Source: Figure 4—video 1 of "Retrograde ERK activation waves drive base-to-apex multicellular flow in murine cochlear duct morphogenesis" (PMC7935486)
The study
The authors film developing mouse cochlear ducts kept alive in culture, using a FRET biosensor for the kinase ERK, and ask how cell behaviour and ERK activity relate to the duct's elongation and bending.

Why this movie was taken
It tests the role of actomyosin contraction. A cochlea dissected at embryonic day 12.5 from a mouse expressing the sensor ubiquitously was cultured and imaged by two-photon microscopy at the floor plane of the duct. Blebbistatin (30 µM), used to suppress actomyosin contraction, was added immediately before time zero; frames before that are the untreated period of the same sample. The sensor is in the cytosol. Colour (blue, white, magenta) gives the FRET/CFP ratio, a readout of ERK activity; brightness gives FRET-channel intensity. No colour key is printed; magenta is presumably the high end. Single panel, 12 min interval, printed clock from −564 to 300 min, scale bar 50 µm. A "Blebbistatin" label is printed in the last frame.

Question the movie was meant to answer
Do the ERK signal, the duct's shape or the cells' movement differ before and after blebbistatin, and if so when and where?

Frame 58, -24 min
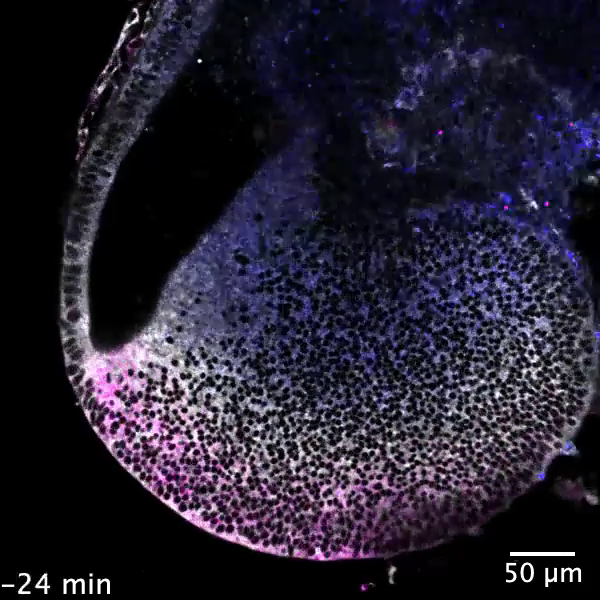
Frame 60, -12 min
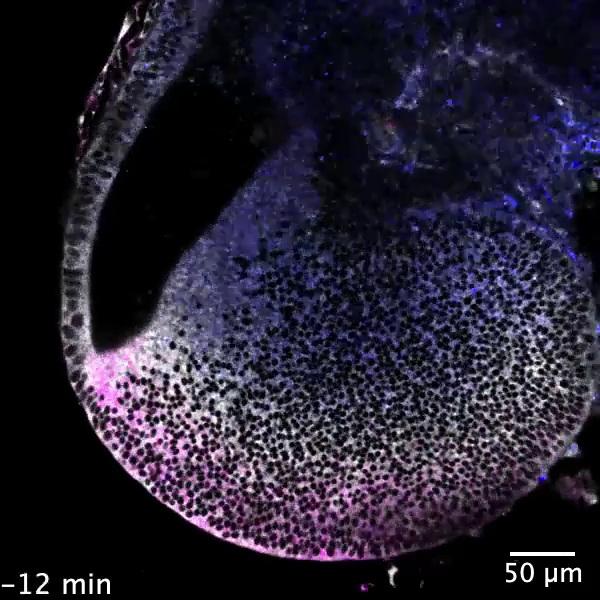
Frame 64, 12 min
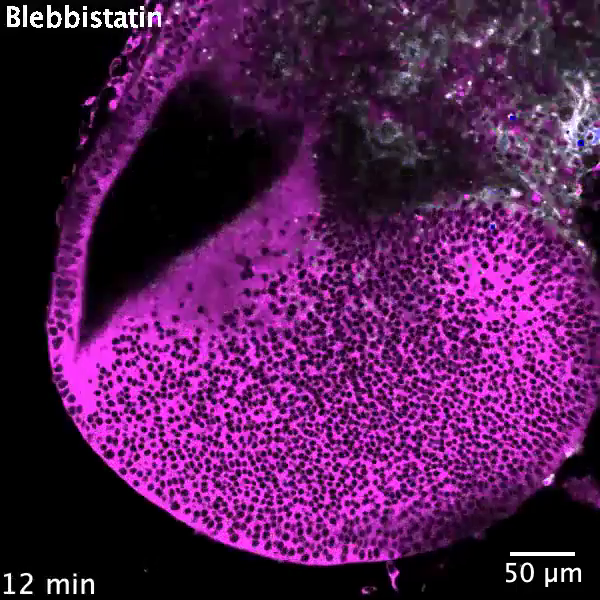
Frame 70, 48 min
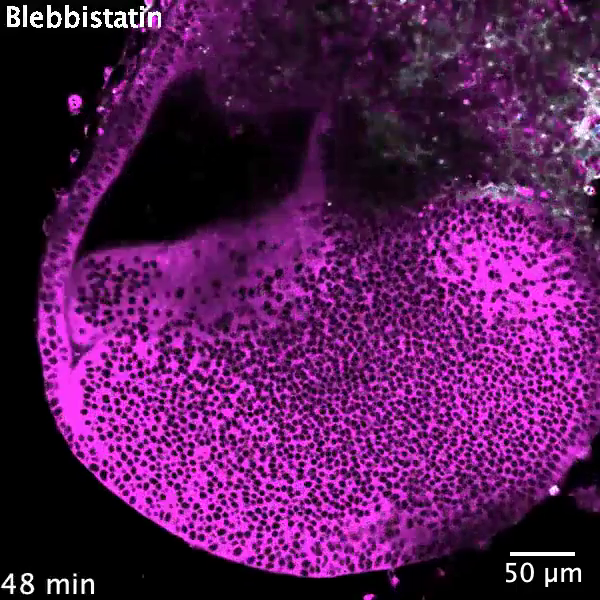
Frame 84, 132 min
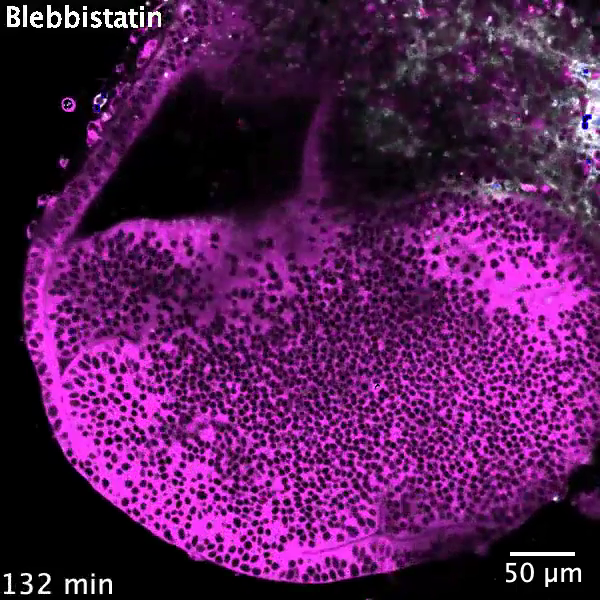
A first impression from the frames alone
Cell flow outlasts the jump in ERK readout, then stops between 12 and 24 min. Seen (earlier tracking in notes): the readout is already high at 0 min, yet nuclei move apically at about 20 µm/h until 12 min, under 5 µm/h from 12 to 24 min, and near zero by 48 min. There was no slowing before the drug. Inference: high ERK does not itself stop movement at once. The delay could be the time for myosin loss to reach deeper tissue, the time for the flow to respond to loss of the ERK gradient, or toxicity. The order separates the signal change from the movement change, which a before-and-after comparison would miss.

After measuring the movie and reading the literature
Cell flow fades after blebbistatin; signal jumps first
In one growing mouse inner-ear duct, a myosin-blocking drug is followed by an instant jump in the colour read as ERK activity and by a gradual fading of the cells' flow over about an hour while the tissue swells, but the colour jump may largely be the drug's own glow, so the order says little about ERK.

The decisive tests of cause cannot be run: there are no raw channels, no drug-only sample and no second blebbistatin movie. What follows is one sample at 12 min sampling.

In the untreated duct, cells on the convex side stream from base to apex. The first reader said this flow outlasts the jump in ERK readout, then stops between 12 and 24 min.

The order is seen. By 0 min all five depth bands within 110 µm of the surface are at the magenta ceiling. Laboratory-frame flow in the mid sector was 20.1±2.2 µm/h before, then 25.2, 15.7, 1.9, 3.7 and 1.0 from -12 min. Two of three sectors agree; the basal sector keeps moving, largely outward.

The sharp stop is not secure. The duct swells at 0.25-0.27 per h against 0.019 before, and its centre reverses direction. Relative to the centre, convex flow already falls at 0-12 min, from 17.8 to 6.5 µm/h. Net shear stays within its pre-drug range at 0-12 min (0.188 per h), is 0.140 at 12-24, lower than 23 of 25 pre-drug intervals, and is below all 25 only from 24 min. Other window sizes allow a start at 0-12. The fitted half-life is about 23 min. This is a graded run-down over about an hour. Cyclopamine addition, one movie, gives neither swelling nor slowing.

What the colour means is the larger problem. Displayed FRET brightness rose 1.65-fold in 287 flow-matched windows, against 0.99-1.01 before. In 92 unclipped windows the CFP inferred from colour did not fall: 1.06-fold, up in 62 of 92. Pure FRET gain should lower it. This speaks against a purely FRET-based jump, but relies on an assumed colour key, and gain or focus changes are not excluded. Blebbistatin absorbs at 427 nm and is fluorescent; 30 µM was excited at 840 nm and read at 520-560 nm. I infer drug fluorescence is a substantial part. No published spectrum found matches these settings, so it is not proven. If right, the order separates drug arrival from drug effect.

The paper reports immediate extension, ERK activation and 79% flow loss, but shows only two maps and pooled speeds. The nearest opened papers are this one and PMC4886532. What remains new is the graded time course in one sample; whether high ERK fails to stop movement cannot be judged here. A sensor-free cochlea with blebbistatin, imaged in both channels, would decide the main uncertainty.

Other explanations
1. Real, immediate ERK activation explains most of the jump (about 0.25). For: authors state it; the tissue really stretches. Against: reconstructed CFP does not fall in 62 of 92 windows; nucleus-rich pixels and mesenchyme brighten too.
2. Gain or focal change explains much of the brightness rise (about 0.2 as a contributor). For: lower match scores and a changed plane at addition. Against: alone it should not change a ratio this uniformly.
3. Apparent flow at 0-12 min is bulk displacement (about 0.35 as a contributor). For: centre moved +11.4 then -2.3 µm/h; convex-minus-centre flow fell from 17.8 to 6.5. Against: shear at 0-12 min (0.188) exceeds 18 of 25 pre-drug intervals.
4. Drug penetration delay (about 0.3 as a contributor). For: colour spreads inward between 0 and 12 min. Against: the rim is at ceiling by 0 min.
5. Flow stops because the ERK gradient is lost (about 0.1). Untested: the ratio is clipped.
6. Phototoxicity or toxicity (about 0.15 as a contributor). For: known under blue light. Against, weakly: match scores stay about 0.9 later.
7. Handling or vehicle causes the flow loss (about 0.05). Against: cyclopamine shear 0.116, 0.113, 0.107 per h around addition; one sample.

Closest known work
Nearest: PMC7935486 (source; opened in passages): same movie, extension, ERK rise and 79% flow loss. Left as new: only the graded time course, in one sample.

PMC4886532 (opened in passages): blebbistatin fluorescence, insolubility above 10 µM, phototoxicity, disturbed GFP imaging. Same drug and problem; different samples, optics and no ERK sensor. Left as new: its possible effect on this ratio, not proven.

PMC8652271 (opened in passages): mouse cochlea, nuclear movement and bending; no blebbistatin found.

PMC6387119 (opened in passages): review of ERK imaging in migration; ERK waves control actomyosin contraction; no blebbistatin found.

PMC5112504 (abstract only): bladder distension activates ERK by FRET imaging.

PMC2685721: could not be opened. My searches found no paper timing the loss of this flow.

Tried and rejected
A first dense PIV script returned no output, replaced by a coarser one. Laboratory-frame speed alone was rejected because the sample translates and swells. "Whole-sample displacement explains everything" was rejected because shear persists at 0-12 min. "Decay certainly starts at 12 min" was narrowed: at 12-24 min 2 of 25 pre-drug intervals are lower, and other window sizes allow a start at 0-12. Handling was made unlikely by cyclopamine; its one large frame shift (33 µm/h, 84-96 min) is away from addition. True ratios after 0 min could not be recovered: only 1 window was unclipped in each later interval tested. Two fluorescence searches gave no measurement of blebbistatin in a CFP/YFP sensor.

